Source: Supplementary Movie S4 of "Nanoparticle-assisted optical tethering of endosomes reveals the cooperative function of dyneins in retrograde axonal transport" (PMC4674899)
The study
The authors grow dorsal root ganglion neurons in microfluidic chambers, label endosomes at the axon terminals, and film them in axon segments hundreds of microns from both the terminals and the cell bodies. Retrograde transport (towards the cell body) is driven by dynein motors. They compare different endosome labels and different laser powers to study how motors move the cargo.

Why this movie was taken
It is a comparison case without nanoparticles. Endosomes are stained with the small lipophilic dye DiI, applied only to the axon terminals. The supplement links Movie S4 to DiI at 10 frames per second; the main text's listing order could suggest quantum dots instead, so the label is not fully certain. Single greyscale panel, oblique-illumination fluorescence; bright spots are labelled endosomes. There are about 362 distinct frames, each apparently repeated about three times in the file. No clock is printed. The length of the white scale bar, the meaning of the red arrow and the direction of the cell body are not stated in the text available.

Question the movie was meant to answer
How do labelled endosomes move along the axon over time during laser illumination?

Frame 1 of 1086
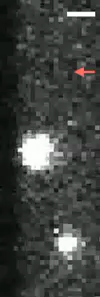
Inside these dorsal root ganglion axons, endosomes that formed at the terminals are being hauled toward the cell body, and this segment lies partway along that route, hundreds of microns from either end. Two labelled carriers are in view, one much brighter than the other. Because dye was given only to the terminals, both have probably already travelled far, assuming the label is DiI, which sits in the endosome's membrane.

From other work, axonal microtubules point their plus ends toward the terminal, so dynein, with its partner dynactin, walks cargo inward toward the minus ends. Several dyneins usually share one endosome, and kinesins on the same cargo can oppose them, so runs are broken by pauses and brief reversals. This traffic brings trophic signals and used membrane home.

The experiment asks how that motion proceeds under laser light, with a small dye in place of nanoparticles. Illumination might alter motor stepping by local heating, or damage it through photochemistry.

The brighter carrier probably holds more dyed membrane, or is several endosomes clustered together; its saturated glow cannot give its true size. The axon and its microtubules are unlabelled, so the two may lie in different axons. One frame cannot show whether either is running or paused.

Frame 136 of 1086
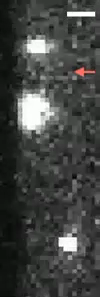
The large endosome runs into a restraint, stalls against it and is thrown back, while a smaller endosome travels freely past. It covers 1.4 scale bars in about the first second, then slows smoothly for 8 s more, about 3.4 bars in all (taking each frame as a separate image at 10 per second). From the stall it jumps back 1.4 bars within about 0.6 s, then drifts back another 0.5 bar or so in shrinking steps.

That sequence fits dyneins stretching an elastic tether until they let go, the tether pulling the cargo back as its tension runs out. Kinesins would have to move it more than twice as fast as its own best run. What the tether is cannot be seen.

The smaller carrier comes from behind, passes beside the dim fixed one, joins the large one's track, overlaps it for about 2.5 s and emerges ahead at 1.4–1.7 bars per second before and after. An exchange during the overlap cannot be excluded. Since dye was given only at the terminals, this shared direction is probably retrograde, hence dynein-driven. The obstacle to the large endosome is therefore not a complete block of the axon.

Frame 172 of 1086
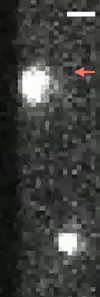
The two carriers travel independently: the small endosome runs ahead and leaves the segment while the large one is still paused, then the large one sets off in the same direction. The small carrier covers about 1.7 scale bars in its last 1.2 s and runs out of view without slowing, so it does not meet the restraint that holds the large one. The large carrier rests where its recoil ended for about 2 s more, then advances about one bar over 1.4 s, so its pause was reversible and its motors still work under the laser.

At this scale drag stops a cargo almost instantly when force ceases, so gradual acceleration probably means more dyneins engaging, or slack in a tether being taken up before it resists. The frames cannot separate these.

The carriers dim at different moments, the third staying bright through some of the large one's dips, so those dips are not a drop in illumination. They fit focus change or label blinking, leaving the dye's identity open.

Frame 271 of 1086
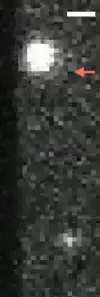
The large endosome repeats its cycle: it pulls forward and slows, is thrown back, and pulls forward again to the same place. It gains about 0.9 of a scale bar in 3 s, then returns 1.5 bars in 0.8 s, the quickest part taking 0.7 bar in about 0.2 s. It turns onward within a fraction of a second, regains 0.9 bar in the next 1.4 s and creeps the remainder over several seconds.

Both stalls lie within about a tenth of a bar of the first one. A restraint that yields but pulls harder the further it is stretched would slow dyneins in just this way, and their release would give the fast return. Kinesins alone would not explain the shared stalling place. The quick restart suggests that dyneins rebind the microtubule before the recoil has run its course.

The endosome is seen at successive positions through the return, so this is one cargo. Near the end it disappears for two sampled images and comes back in place, and the fixed carrier dims separately a little later. These are blinks or focus changes, not bleaching or laser failure.

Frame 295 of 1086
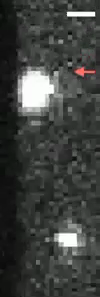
The large endosome gives way again, this time in two stages. It creeps about 0.1 of a scale bar further to its furthest point so far over 1.4 s, then slips back about 0.7 bar in 0.6 s, catches for about 0.4 s, and slips another 0.7 bar within 0.2 s. It loses about 1.3 bars in one second, whereas gaining that distance had taken more than 4 s.

The catch partway suggests that only some dyneins let go at first, or that one rebound and briefly held the load before the whole team failed. Tether recoil fits the fast second stage better than kinesin stepping, because it is about twice as fast as any onward run seen so far.

The endosome dims before and during the first stage and brightens after the second, but its successive positions overlap along one slightly tilted path. It is therefore almost certainly the same cargo. The fixed carrier recovers within about 0.2 s and stays bright during that dip, so its own dimming was reversible.

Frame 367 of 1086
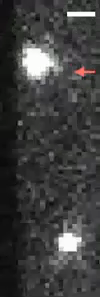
The large endosome goes through another full cycle and returns to its stalling place. It advances 0.8 of a scale bar in 1.2 s, holds for about 1.2 s, creeps on to within 0.3 bar of the usual far point, then jumps back one bar within 0.2 s and 1.55 bars within 0.8 s. It turns at once and regains all of that ground in 3 s, fast at first and then ever more slowly. Over the interval it nets about one bar. The fixed carrier stays put, so the axon or stage is not drifting.

The return's first step is at least three times faster than the endosome's best onward pace, and the return fades before the endosome turns. That asymmetry is what detachment from a stretched tether should give; alternating dyneins and kinesins would not need it. The immediate restart suggests some dyneins rebind within a fraction of a second.

The endosome stays bright on one path through the jump, so a carrier swap is unlikely, and laser exposure has not stopped its motion.

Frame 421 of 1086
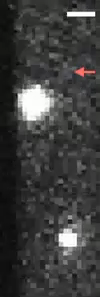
The large endosome strains further than before and then lets go completely. It creeps onward about 0.4 of a scale bar over 4.6 s, reaching the furthest point so far, then falls back one bar within 0.2 s, 1.8 bars within 0.6 s, and almost stops there.

Dyneins pulling ever harder on a stretched tether until they detach together would explain this. The longest stretch is followed by the longest fast return so far, as recoil would predict. The first step is three or more times faster than any onward run here, too fast to look like ordinary kinesin stepping, although the bar's length is unknown. Unlike the last return, this one is not followed at once by a new run, so dyneins have not yet regained the track.

The endosome is dim before the return, but intermediate positions are caught, so one cargo makes the move.

The fixed carrier switches off and on several times just before the jump while the large one remains visible. Such abrupt, complete and reversible losses rule out bleaching or laser change. They favour blinking, as of quantum dots, over DiI, though a focus change remains possible.

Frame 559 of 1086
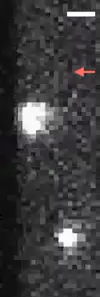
The large endosome settles at the end of its return, makes one brief, failed run, and then rests for the longest stretch so far. It drifts back another 0.4 of a scale bar over about 3 s, runs onward 1.1 bars in 1.4 s, and is back within 0.1 bar of its starting place soon after. The return takes about 0.85 bar in 0.6 s. For the last 8 s it stays there, settling back a further third of a bar.

The run ends about a bar short of the usual stalling place, so a high load is not always needed for the motors to let go. Probably few dyneins were engaged. Returning to the same spot fits the relaxed position of a tether, where little force acts on the cargo; a local obstacle to backward movement would also fit.

During the rest the endosome dims and recovers without changing place, so brightness varies without a carrier swap. The rest itself probably means detached motors or too few to pull. Lasting laser damage cannot yet be judged.

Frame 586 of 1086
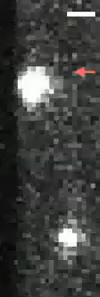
The large endosome breaks out of its long rest of about 10 s and runs onward again, so the stall was reversible and its motors had not been permanently disabled by the laser. It barely stirs at first, creeps about 0.3 of a scale bar in 1.2 s, then covers 0.85 bar in the next second. The quickest stretch, about 1.2 bars per second, is close to the pace of its first run into view.

The gradual start probably reflects more dyneins engaging one after another. Once they pull together, the endosome moves at nearly its free speed while still well short of the place where it usually stalls. A tether should resist little there, so this speed suits a restraint that tightens with stretch better than a uniformly crowded track.

The endosome appears at successive positions along the path, so this is convincingly one cargo. The fixed carrier keeps its place.

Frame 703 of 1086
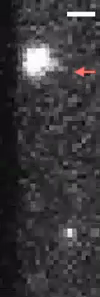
The large endosome repeats its cycle: a slowing advance, a sudden fall back, and a second slowing advance to the same place. It gains about 0.8 of a scale bar in 4 s and holds near there for a second or so. It then drops 1.3 bars within about 0.6 s, the fastest part being 0.9 bar in 0.2 s. It turns at once, wins back half the loss in the next 1.2 s and the rest over nearly 5 s.

Both advances fade out within a tenth of a bar of each other and close to most of the earlier stalls. Dyneins slowing under the rising load of a tether until they let go would fit, and so would the return's speed. This return stops well short of the old resting place, which need not argue against a tether: dyneins rebinding during the recoil could catch the cargo early, as the immediate restart suggests.

The endosome blinks off for a moment during the first advance and reappears in place, and it is followed through the return, so this is one cargo. The fixed carrier holds its place and dims only at the end, while the large one stays bright.

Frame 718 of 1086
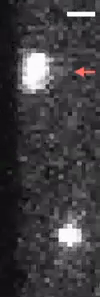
The large endosome loses its hold at the far end of its advance and starts back toward the fixed carrier. It stays there, bright and almost motionless, for about 1.2 s, then shifts back roughly 0.4 of a scale bar within about 0.2 s. Its image also lengthens along the path, probably because it moved during the exposure, though two clustered endosomes separating could look the same.

The stall before the sudden return fits dyneins straining near their limit and then letting go. Elastic recoil could then drive the endosome back, as its earlier returns suggest. This step alone, cut short by the exposure, cannot exclude kinesins taking over.

The endosome does not dim beforehand, and its stretched image overlaps its old position. A carrier swap is therefore unlikely here, and dimming is not a required prelude to reversal. The fixed carrier recovers within about 0.2 s and stays put, so its latest dimming was reversible and the axon has not shifted.

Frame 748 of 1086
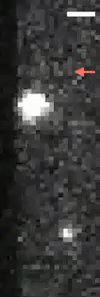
The large endosome completes its return, fast at first and then slowing steadily until it barely moves. It shifts back about 0.7 of a scale bar in the first 0.2–0.4 s, then only about half a bar over the next 2.4 s, in shrinking steps. With the movement already under way, it has lost about 1.7 bars, more than it had gained since its last return.

This fading pace is what a stretched tether would give as its tension runs out after dyneins let go. Dyneins rebinding as a brake could add to the slowing. It settles within about half a bar of its old resting place, close to where a tether would go slack.

The endosome becomes compact again and leaves nothing behind, so its earlier elongation was probably motion during the exposure rather than two endosomes separating. It stays bright while the fixed carrier dims in place, so the dimming is not a laser change.

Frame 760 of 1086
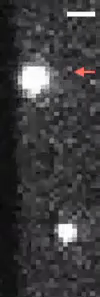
The large endosome runs onward again soon after its return faded out, so its motors regained the track within about a second. It hesitates for a moment, covers about 0.3 of a scale bar in its fastest 0.2 s, and gains about 0.85 bar in 1.2 s. That wins back half of the 1.7 bars it had lost.

The start is more abrupt than the creep that preceded some earlier runs. Several dyneins may have engaged together, or some may have stayed near the microtubule through the return. The slower second half would suit load building from a stretching tether, but also a chance loss of motors.

The onward peak, about 1.5 bars per second, is close to the pace of its first run into view. The last return's quickest stretch was about twice as fast. That difference favours recoil over motor stepping for the return.

The endosome stays bright along a continuous path, while the fixed carrier recovers its brightness in place.

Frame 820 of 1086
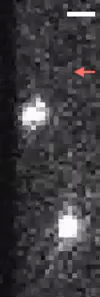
The large endosome completes another cycle of advance, stall and sudden return, and ends with a net loss. It gains about 0.8 of a scale bar in 2.5 s, reaches the usual stalling place and holds there for about 2 s. It then jumps back one bar within 0.2 s, half a bar more in the next 0.4 s, and another half bar over 0.6 s.

The return is fastest at its start and then fades, as tether recoil should after dyneins stalled under load let go. Kinesins pulling steadily would give an even pace. The opening step is again at least three times faster than any onward run. Over the last few seconds dyneins brought the cargo to the same limit as before, although it started from a different place. This points to a repeatable balance between their pull and a fixed restraint.

The endosome dims during the hold and brightens before it returns, and it is caught partway back, which favours a single cargo. The other carrier moves only slightly, and in the onward direction, so the axon has not slid backward.

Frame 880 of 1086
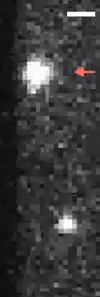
The large endosome's return dies away, and the endosome then turns onward and wins back most of what it lost. It slips back only about 0.4 of a scale bar in shrinking steps over 2 s and stays almost still for about a second. It then advances about 1.2 bars in 1.2 s and a further 0.6 bar, more slowly, over the next 2.5 s.

It comes to rest slightly behind its old resting place, as a tether running slack would allow. The time since the dyneins let go is longer than after most returns. Perhaps they took longer to rebind, so the recoil ran its full course.

The onward run is quick and then slows as the endosome nears the region where it usually stalls. This suits load rising with stretch better than a chance loss of motors. The endosome stays bright along a continuous path, so this is one cargo. The fixed carrier dims and recovers, then dims again, while holding essentially the same place.

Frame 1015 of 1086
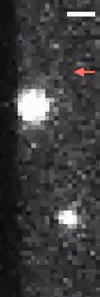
The large endosome goes through two more cycles of advance and return and ends about 1.2 scale bars behind its start, so over these 13.5 s its motors make no lasting progress. It creeps up 0.45 bar in about 3.5 s and stalls for 2 s. It then falls back 0.9 bar in 0.4 s and another 0.6 bar with fading pace over 2 s. It regains all of that in 3 s, stalls only briefly, and falls back 1.1 bars in 0.6 s and nearly half a bar more over the next 1.6 s.

Both stalls lie within a tenth of a bar of each other. Slow gain to a set point, abrupt loss and a fading return again suit dyneins straining on a tether until they let go. The time at the stall differs, as expected if detachment under load is a chance event.

The endosome stays visible along one path, so this is one cargo still active under the laser. The “fixed” carrier creeps about a quarter bar onward, while the large one's stalling place does not shift with it. The creep is therefore probably its own movement, not drift of the whole axon.

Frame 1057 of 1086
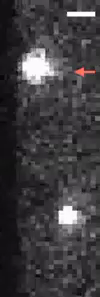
The large endosome is hauled onward again, so its motors have re-engaged after the last return and still work this late under the laser. It first settles back about 0.1 of a scale bar, then turns and gains about 1.5 bars in under 4 s. The fastest part is about 0.6 bar in the first second after the turn. The pace then fades as it nears the place where earlier advances stalled.

The abrupt turn would suit several dyneins taking hold within a short time. The slowing repeats what nearly every advance has done on reaching this region. A repeatable limit there, such as a stretched tether, is therefore better supported than a chance loss of motors. Opposing kinesins would explain the slowing but not the shared place. The endosome is still creeping, so it may yet pass it.

The endosome stays bright along a continuous path, so this is one cargo. The fixed carrier barely shifts, so axon drift cannot explain the run.

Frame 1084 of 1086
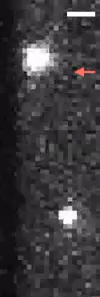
The large endosome reaches its usual stalling place, creeping onward under what looks like heavy load, and it has not let go by the time the movie is almost over. It gains only about 0.3 of a scale bar in 2.7 s, roughly a fifth of its pace just after the turn. Most of that comes early and in the last half second, and the wobble between them is within the flicker of its outline.

Dyneins near stall, held back by a stretched tether, could produce this creep. So could a partly cleared obstacle or too few engaged motors. The slow gain argues against a rigid stop at the far point and suits a yielding restraint better. The endosome ends within a tenth of a bar of its first stall, so the restraint has neither given way nor moved.

The endosome remains bright and mobile, and the other carrier stays put, so the axon has not drifted. Laser exposure has therefore not abolished transport here, though without a lower-power comparison, subtler effects on the motors cannot be excluded.

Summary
Dorsal root ganglion neurons return endosomes from their terminals to the cell body. In other work, teams of dynein pull them along microtubules, often against kinesins on the same cargo. Times here take each frame as a separate image at 10 per second, because every frame compared differs from its neighbours. One large endosome ran into the segment, slowed over 9 s and stalled. For the rest of the movie it repeated one cycle: a slowing advance, a stall at nearly the same place, and a sudden return of one to two and a half scale bars. It did this eleven times, in some cycles turning onward within a second and in others resting, once for about 10 s. The endosome can be followed throughout as one cargo, apart from brief blinks and one overlap with another carrier. That smaller carrier came from behind, passed both others and left by about 15 s, at roughly 1.5 bars per second. The dim carrier crept onward by about one bar.

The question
The movie answers partly. One labelled endosome travelled straight through, as free retrograde cargo should. Another was trapped in cycles of load, detachment and re-engagement (frames 91–109, 329–367, 413–421, 807–880), and it was still pulling at the end, so illumination did not abolish transport. Companion movies show the same stall-and-jump pattern; in Movie S5 the endosome finally escapes and runs on. The movie cannot say whether the laser changed motor stepping or helped form the restraint, because it has no lower-power comparison. True speed and direction are unconfirmed. If the bar is 1 µm, the small carrier's pace matches the 1.5 µm/s measured for neurotrophin carriers in these axons (PMC9008462).

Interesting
First, the returns look like elastic recoil. Several begin with about one bar in 0.2 s, roughly three times the fastest onward pace, and most then fade. Ten of the eleven stalls lie within about half a bar of one another. I am fairly sure that dyneins stall on a yielding restraint and let go, but not what the restraint is. Filming faster, with dynein or kinesin inhibited, would test it; recoil should survive loss of kinesin.

Second, the dim carrier creeps onward by about one bar, mostly after 70 s, while the large endosome's stalling place stays put. Drift of the whole axon or stage is therefore unlikely, and slow movement of its own, or of its own axon, more likely. Labelling the microtubules and axon surface would separate these.

Third, the label is doubtful. The supplement calls this DiI, yet both lasting carriers switch off completely and return, without clear bleaching in their saturated images, whereas the carrier in Movie S5 fades steadily. Blinking is typical of quantum dots (PMC9008462), though focus changes could mimic it. Emission spectra or a matched DiI film would decide.

